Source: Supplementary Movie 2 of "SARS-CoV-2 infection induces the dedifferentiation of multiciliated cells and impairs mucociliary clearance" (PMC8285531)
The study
The authors infect reconstructed human bronchial epithelium (MucilAir: primary cells grown at an air/liquid interface, with ciliated, goblet and basal cells) with SARS-CoV-2, and examine the structure and function of the tissue.

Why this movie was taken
It is the infected sample in a mucociliary clearance assay, 7 days after infection; Supplementary Movie 1 is the mock-infected counterpart. Polystyrene beads, 30 µm, were placed on the apical surface and filmed in brightfield at 37 °C, one picture every 2 s for 1 min, within 15 min of adding them. There is no fluorescent marker. The first half of the movie shows the beads (round objects) on the epithelium; the second half shows the computed bead tracks on a dark grid, colour-coded for speed from violet (0) to red (35; unit not printed, probably µm/s). The same period is therefore shown twice. Scale bar 30 µm; a clock is printed at bottom right.

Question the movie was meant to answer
How do beads on the surface of an infected epithelium move, in speed and direction?

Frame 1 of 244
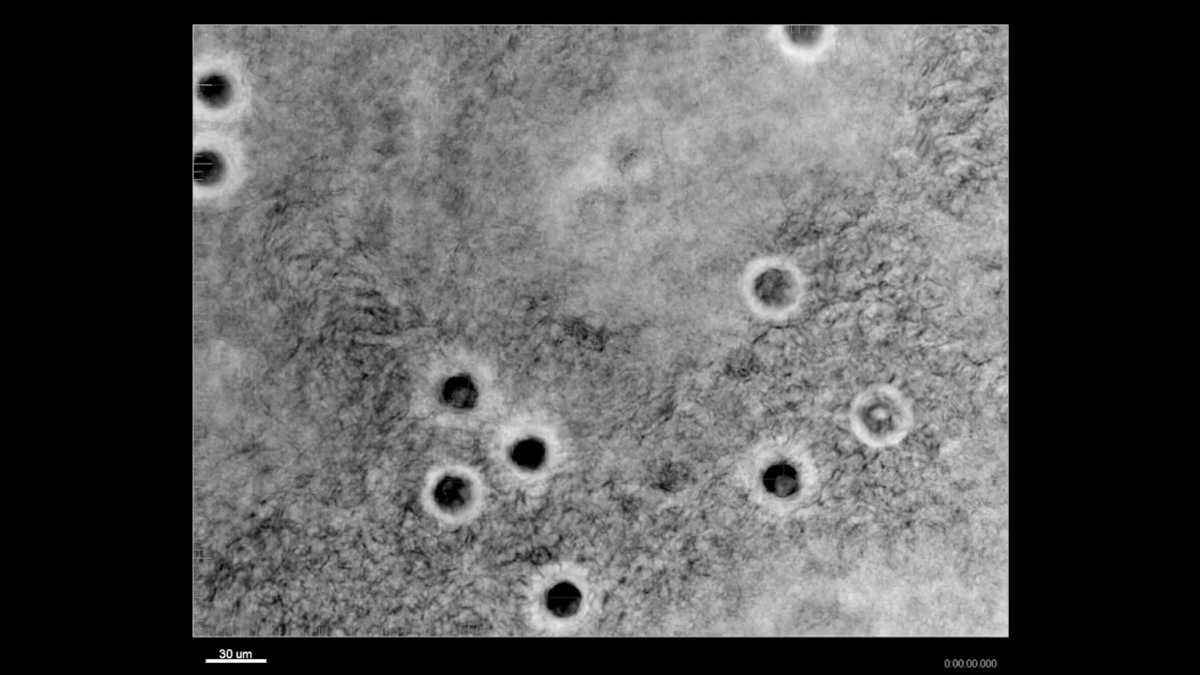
This is a reconstructed human bronchial epithelium seen from its airway side, seven days after SARS-CoV-2 infection. In a healthy airway, goblet cells secrete the mucins of the mucus layer, while basal cells beneath replace lost cells. Each ciliated cell carries hundreds of motile cilia, driven by dynein in their axonemes, which beat several times a second in the thin periciliary fluid. When neighbouring cells beat in a shared direction, their tips push the mucus along as a sheet and clear trapped particles. SARS-CoV-2 is known to infect mainly ciliated cells in such cultures, so the motor of clearance is at risk.

The 30 µm beads are passive cargo. One picture every 2 s cannot resolve single beats, so their displacement will report net transport, which depends on ciliation, beat coordination and mucus properties together.

At time zero about ten beads lie scattered and mostly separate. They differ in focus, so they probably sit at different heights on an uneven surface or in mucus. Fine, strand-like texture fills some regions and is smooth or blurred in others; it could be cilia, mucus or surface relief, and without a marker I can't map ciliated or infected cells. A single frame also cannot tell whether the beads are moving.

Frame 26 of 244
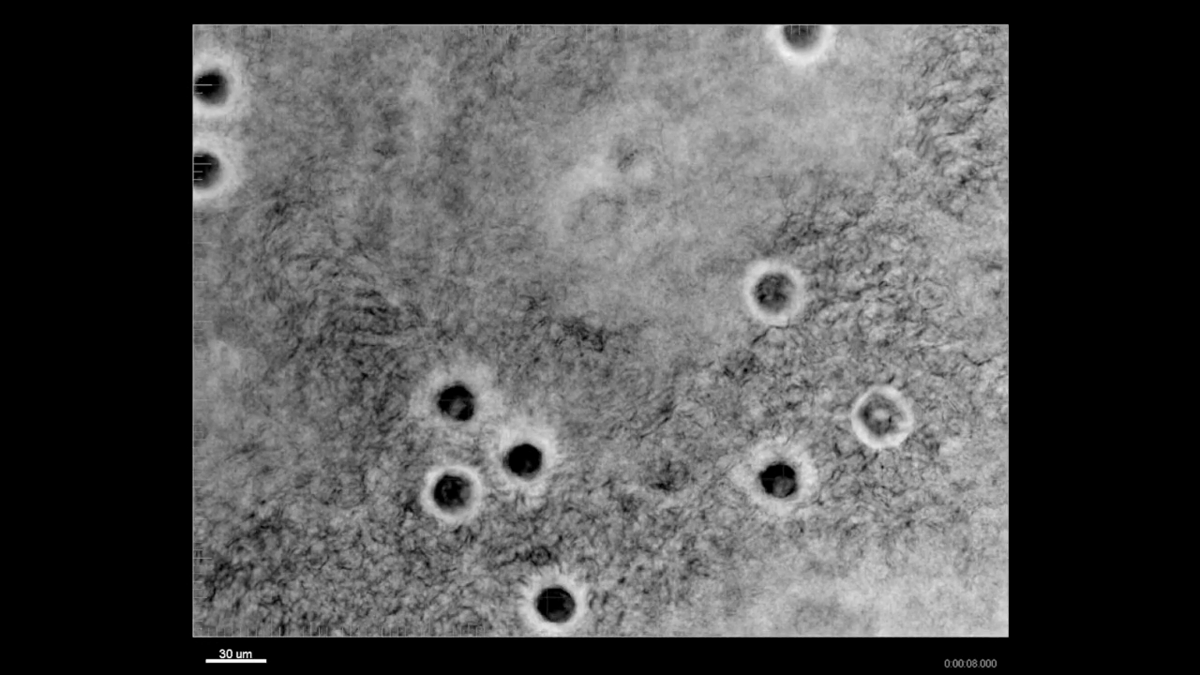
Transport over this epithelium is very weak and uneven. In 8 s by the clock, the most mobile beads, two in the group of three and the one just beyond it, creep about 4-6 µm, well under 1 µm/s. Healthy airway cultures typically carry particles at tens of µm/s. Yet the third bead of that group, a few tens of µm away, stays essentially in place, as does the paler bead near the strand-rich area.

An intact, well-coupled mucus sheet should carry such close neighbours together, so the forces here are probably local. The three mobile beads shift in broadly similar directions, and 30 µm beads diffuse too little to explain it. Residual ciliary beating could push them, but slow fluid drift could too; the still beads may be stuck to mucus or to cells. The strand-like texture keeps its pattern while beads pass, so it is fixed surface or immobile mucus, not a moving carpet. Lost, stalled or uncoordinated cilia remain indistinguishable.

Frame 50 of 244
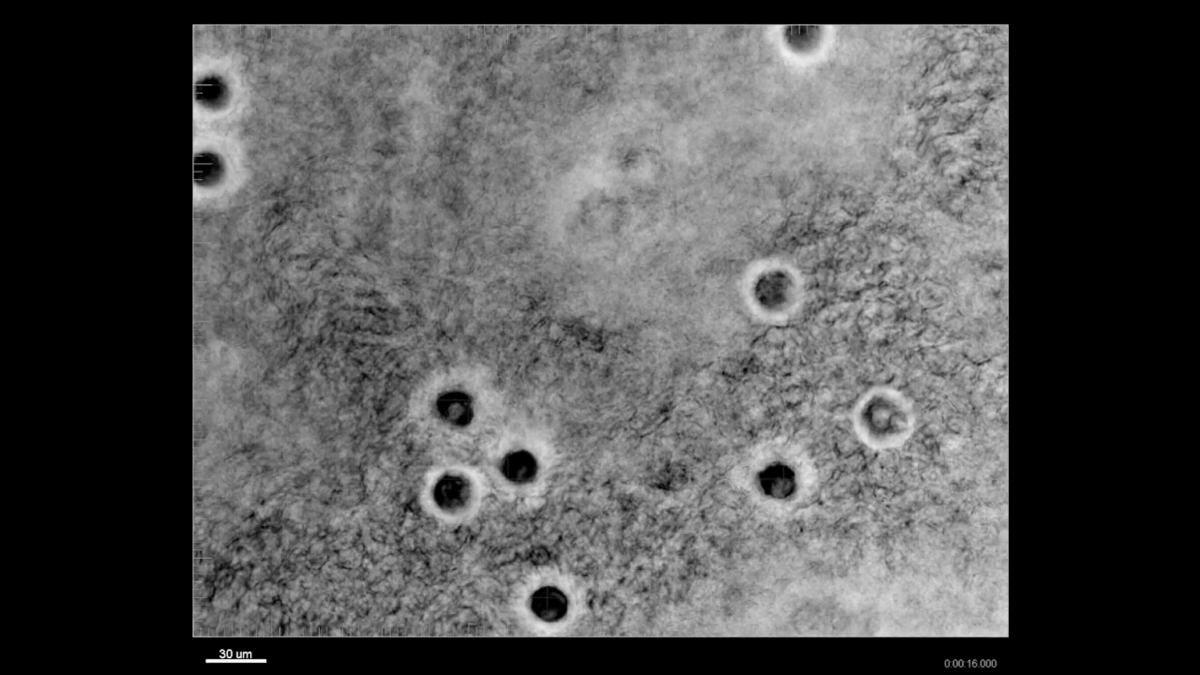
The epithelium still moves its cargo only by a slow, local creep. Between 8 and 16 s the same three beads advance about 3-4 µm each, roughly 0.3-0.5 µm/s, in small steps with no burst. One of the two beads at the field edge drifts about 2 µm, while its neighbour barely moves. The still member of the group of three has not moved, although two beads now edge closer to it.

Their headings now differ by about 80°, against about 40° over the first 8 s: the upper bead of the group heads almost straight toward the still one, its neighbour obliquely, and the bead beyond them sideways. That wider spread argues against one uniform drift and fits weak, locally oriented ciliary pushing or a slow swirl, perhaps with uneven mucus tethering. The light mark inside the upper bead shifts, so it may be rolling, though a focus change could look alike. The surface texture stays put, with no sign of a mucus sheet being carried.

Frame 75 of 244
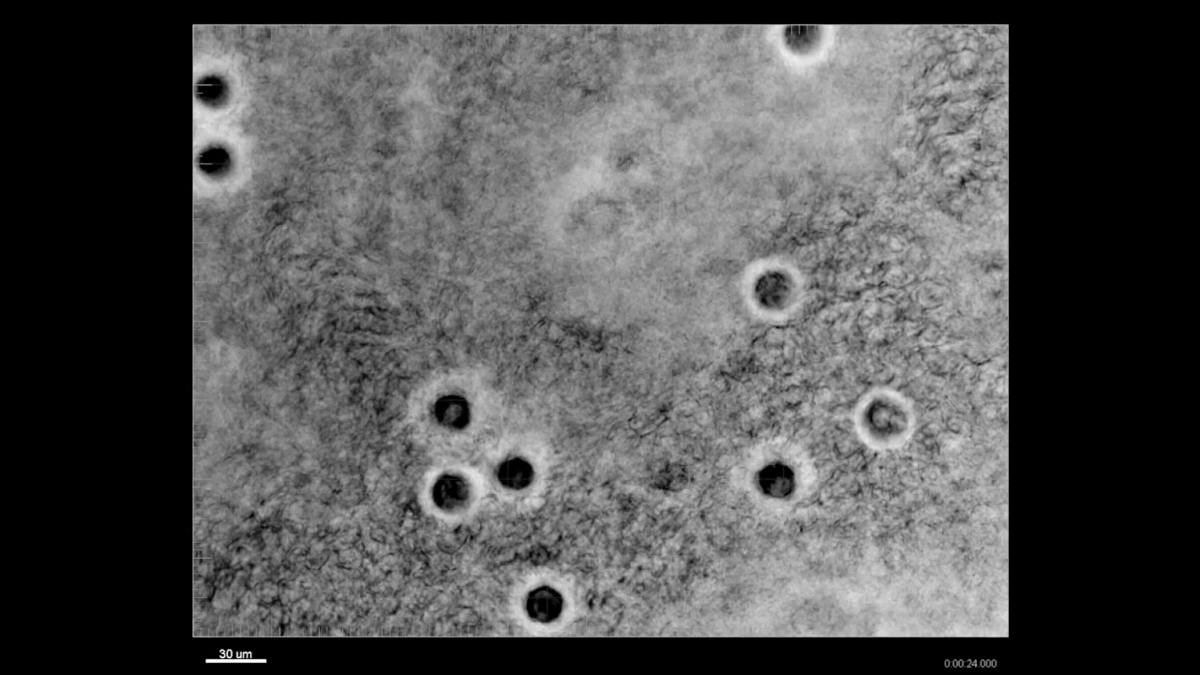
The epithelium still moves its cargo at well under 1 µm/s, and it now moves neighbouring cargo in nearly opposite directions. Over these 8 s, the lower bead of the edge pair becomes the fastest, creeping about 5 µm toward its almost still partner and away from the edge. The two mobile beads of the group and the one beyond them move only 2-4 µm, roughly the other way. One uniform fluid drift cannot do both, so a slow swirl or patches of ciliated cells beating in different orientations fits better.

A non-ciliary force also deserves weight: beads at a liquid surface can draw together by capillarity, and the edge pair and group are closing up. But the bead beyond moves sideways rather than toward the group, so attraction alone is insufficient.

The beads by the strand-rich area hardly move, and the texture stays fixed. This suggests poor force transmission or sticking there, but cannot show whether cilia are missing or merely uncoordinated.

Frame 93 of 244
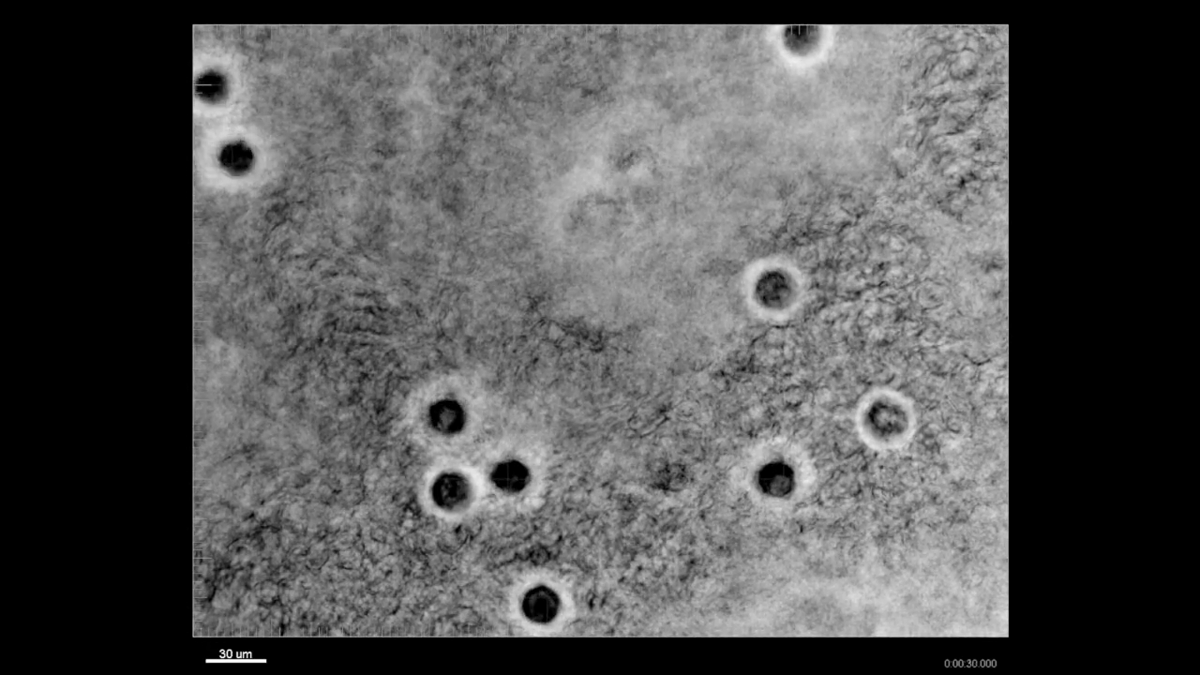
The epithelium now gives one bead an uneven push. The lower bead of the edge pair travels about 11 µm in 6 s, near 2 µm/s, roughly half of it in the last clock second after a near-stop. Other beads stay slow or still: the two mobile members of the group advance 3-4 µm the opposite way, the one beyond about 2 µm, and those near the strand-rich area almost nothing.

A spurt after a pause suggests a bead escaping a mucus tether or reaching better-coupled cilia; both are guesses. The fast bead moves sideways past its partner, slightly widening their gap, so my earlier reading of that pair as drawn together by capillarity now looks wrong. Capillarity remains possible in the group, which still closes up. The fixed texture again argues against a moving mucus sheet: propulsion survives locally but isn't organised into shared transport. If pictures are really 2 s apart rather than the clock's 1 s, these speeds halve.

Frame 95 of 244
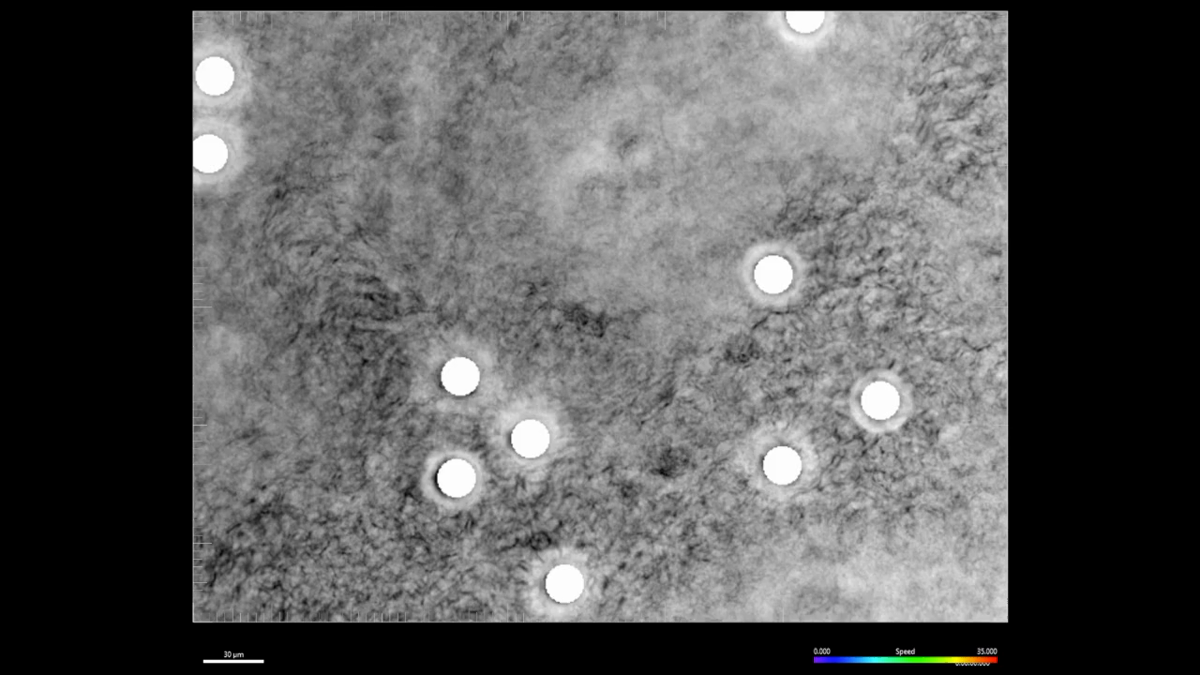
The epithelium itself does not jump here. The movie returns to time zero and shows the same period again, with tracking markers placed over the beads, so the comparison gives each bead's net transport over the whole recording. Allowing for the shifted image panel, the surface landmarks keep their places, so tissue or stage drift cannot explain the bead movement.

Two members of the group of three and the bead beyond them travelled only about 12-14 µm and the lower edge bead about 17 µm, roughly 0.4-0.6 µm/s by the clock, or half that if pictures are 2 s apart. The others moved about 1-3 µm. Such speeds sit at the very bottom of the 0-35 scale.

Net headings turn gradually by about 50° across the three beads, less than the spread within some shorter intervals, while the edge bead goes nearly opposite to the last of them. That would fit a slow swirl, probably from weak, locally oriented beating, though passive fluid flow remains possible. In other bronchial cultures, swirls from about 10 µm upward follow domains of circularly ordered beating, and the largest ones scale with the density of cilia (PMC5799192).

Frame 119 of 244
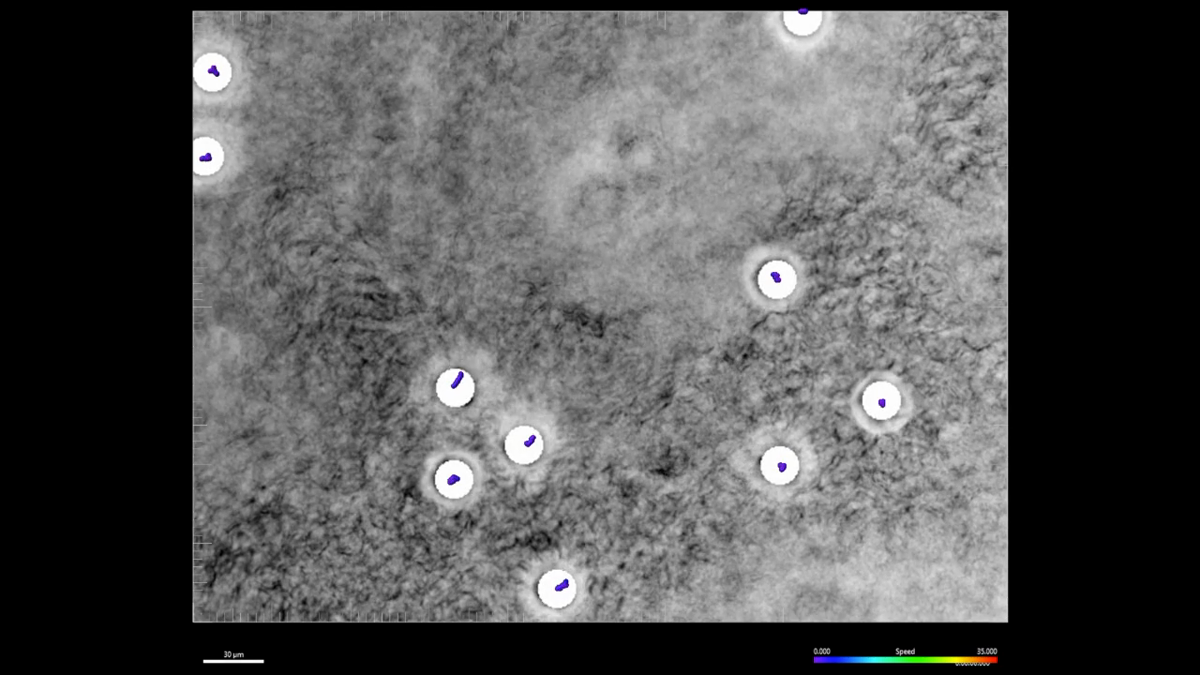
The epithelium still delivers only sparse, halting pushes. In this replay the two mobile group members travel about 5-6 and 4 µm and the bead beyond them about 5 µm, and all their tracks stay at the very bottom of the speed scale. The two group members pause, then step within about a second of each other, the lower one first, at 6-8 s. The bead beyond them creeps steadily at about 0.6-0.8 µm/s instead; the jump in its track is the marker's, not the bead's. Near-simultaneous steps fit a locally coupled push or a slip in a common patch of mucus; which one is a guess.

The upper group bead leaves the longest and straightest track. The nearly still beads retrace small knots, as tethered or evenly balanced cargo would, though the smallest kinks approach tracking error.

The edge pair separates by about 2-3 µm, mostly because the upper bead shifts away. The field edge cuts the lower bead, so its own small movement is uncertain and does not show a reversed drive. Single ciliary beats remain unresolved.

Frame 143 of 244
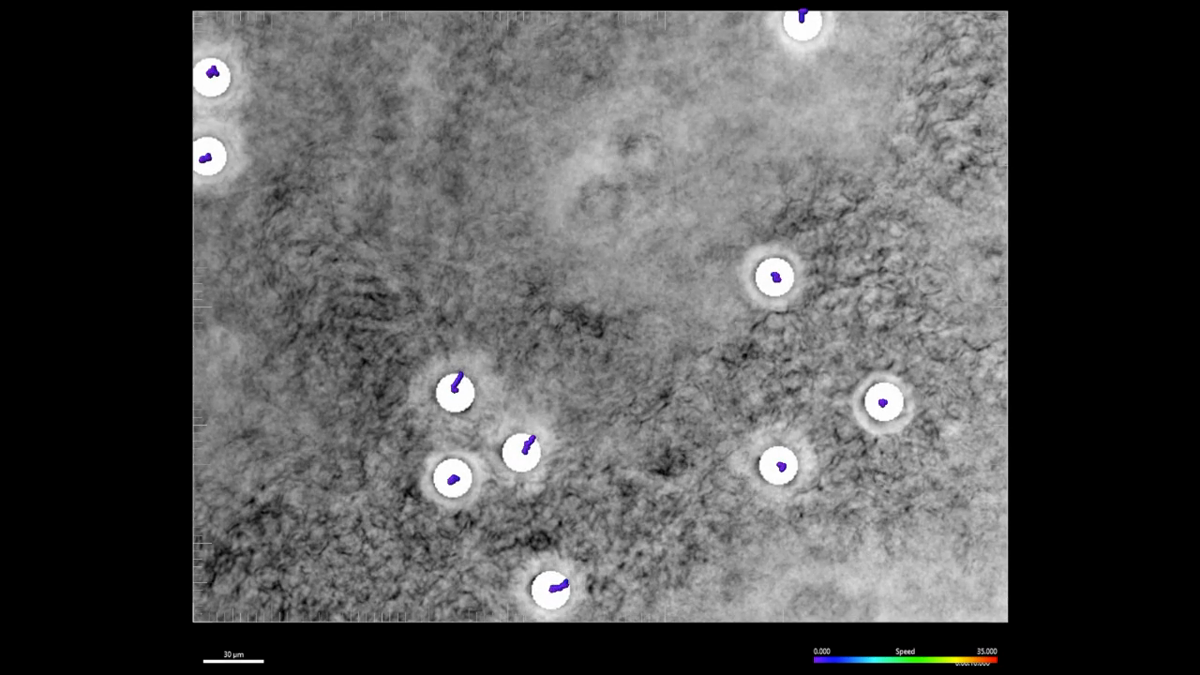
The epithelium keeps pushing only locally and intermittently, and the near-shared step of the previous interval does not persist. The upper group bead, the faster of the two before, now covers only 2-3 µm, mainly in two short steps near the start and at about 14-15 s, and hardly moves between them. Its neighbour continues at a fairly even 0.5 µm/s for about 4 µm, on a heading within about 20°. The bead beyond them moves sideways by about 3 µm. A common fluid current should not let two beads some 44 µm apart swap places as the faster one, so changing mucus tethers or separate patches of ciliary push are more likely; stalled beating and sticking look the same here.

This replay covers the period I first described at 8-16 s. The three headings again spread by about 80°, wider than the roughly 50° of the net paths.

At the edge, the upper bead now moves back and closes the gap by about 2 µm, so the drive or tether varies there too. Average speeds stay near or below 0.6 µm/s. The top bead's sudden track extension is unreliable because the field cuts it off.

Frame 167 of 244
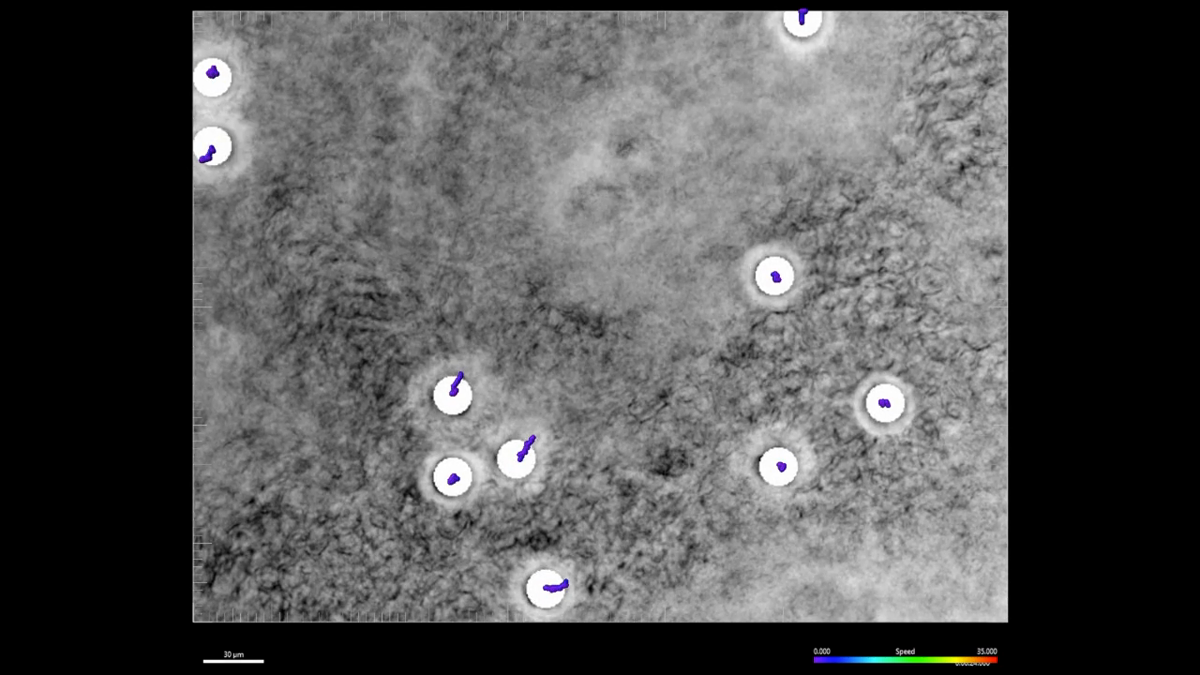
The epithelium still gives only weak pushes, and one of them grows stronger. This replay covers 16-24 s. The lower edge bead creeps about 2 µm in the first half and 4-5 µm in the second, reaching roughly 2 µm/s in the last second as it moves away from the field edge and obliquely toward its nearly motionless partner. The field edge still cuts this bead for most of the interval, so the sharp bend in its track is unreliable. The orientation of a ciliated cell's beat is set by its basal bodies and is known not to swing round within seconds, so a change of pace is easier to explain than a turn: probably a mucus tether giving way, or better-coupled cilia under the bead.

The neighbour of the upper group bead keeps an even creep, about 4 µm in the 8 s, roughly the opposite way. The upper bead moves about 2 µm, half of it in the last second as the edge bead speeds up, and the one beyond them 2-3 µm sideways. The still group member and the beads by the strand-rich area end within about 1 µm of where they began. The closing group still allows capillary attraction. The similar timing could be coincidence; the opposed directions argue against shared transport.

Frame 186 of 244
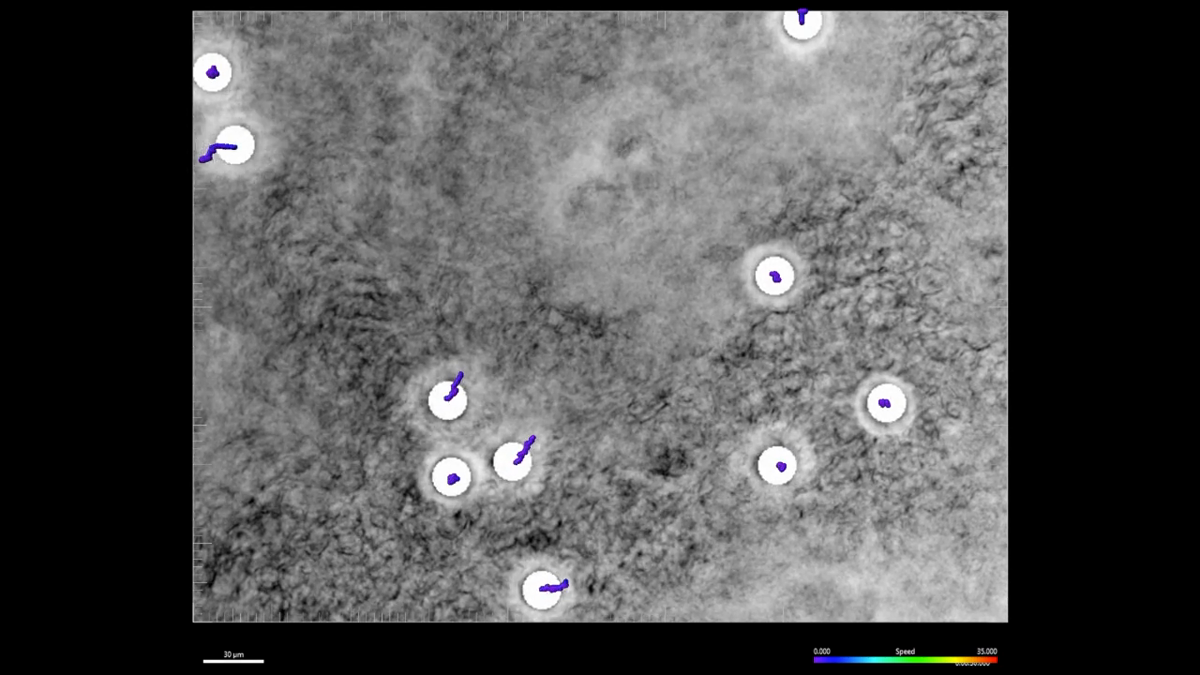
The epithelium still applies an uneven local push, and the edge bead now keeps one heading long enough to show its character. Through 24-30 s that lower bead travels about 11 µm nearly straight: a creep of about 6 µm, a near-stop, then about 5 µm in the last second along nearly the same line. A mucus tether simply recoiling should slow as it relaxes, so this restart argues against recoil. A persistent drive meeting variable resistance, as in stick-slip through mucus, fits better; ciliary beating could supply it, or fluid flow.

Its partner shifts about 2 µm almost at right angles late on, so the two aren't carried as one sheet. The upper group bead advances about 4 µm, and its neighbour and the bead beyond 2-3 µm, roughly opposite to the edge bead. That neighbour now heads within about 20° of the still group member and ends about one bead diameter from it, centre to centre, so the two are nearly touching; attraction at short range could add to the push here. Beads near the strand-rich area barely move, and every track stays near the bottom of the speed scale. The edge bead's net path over the recording is about 17 µm.

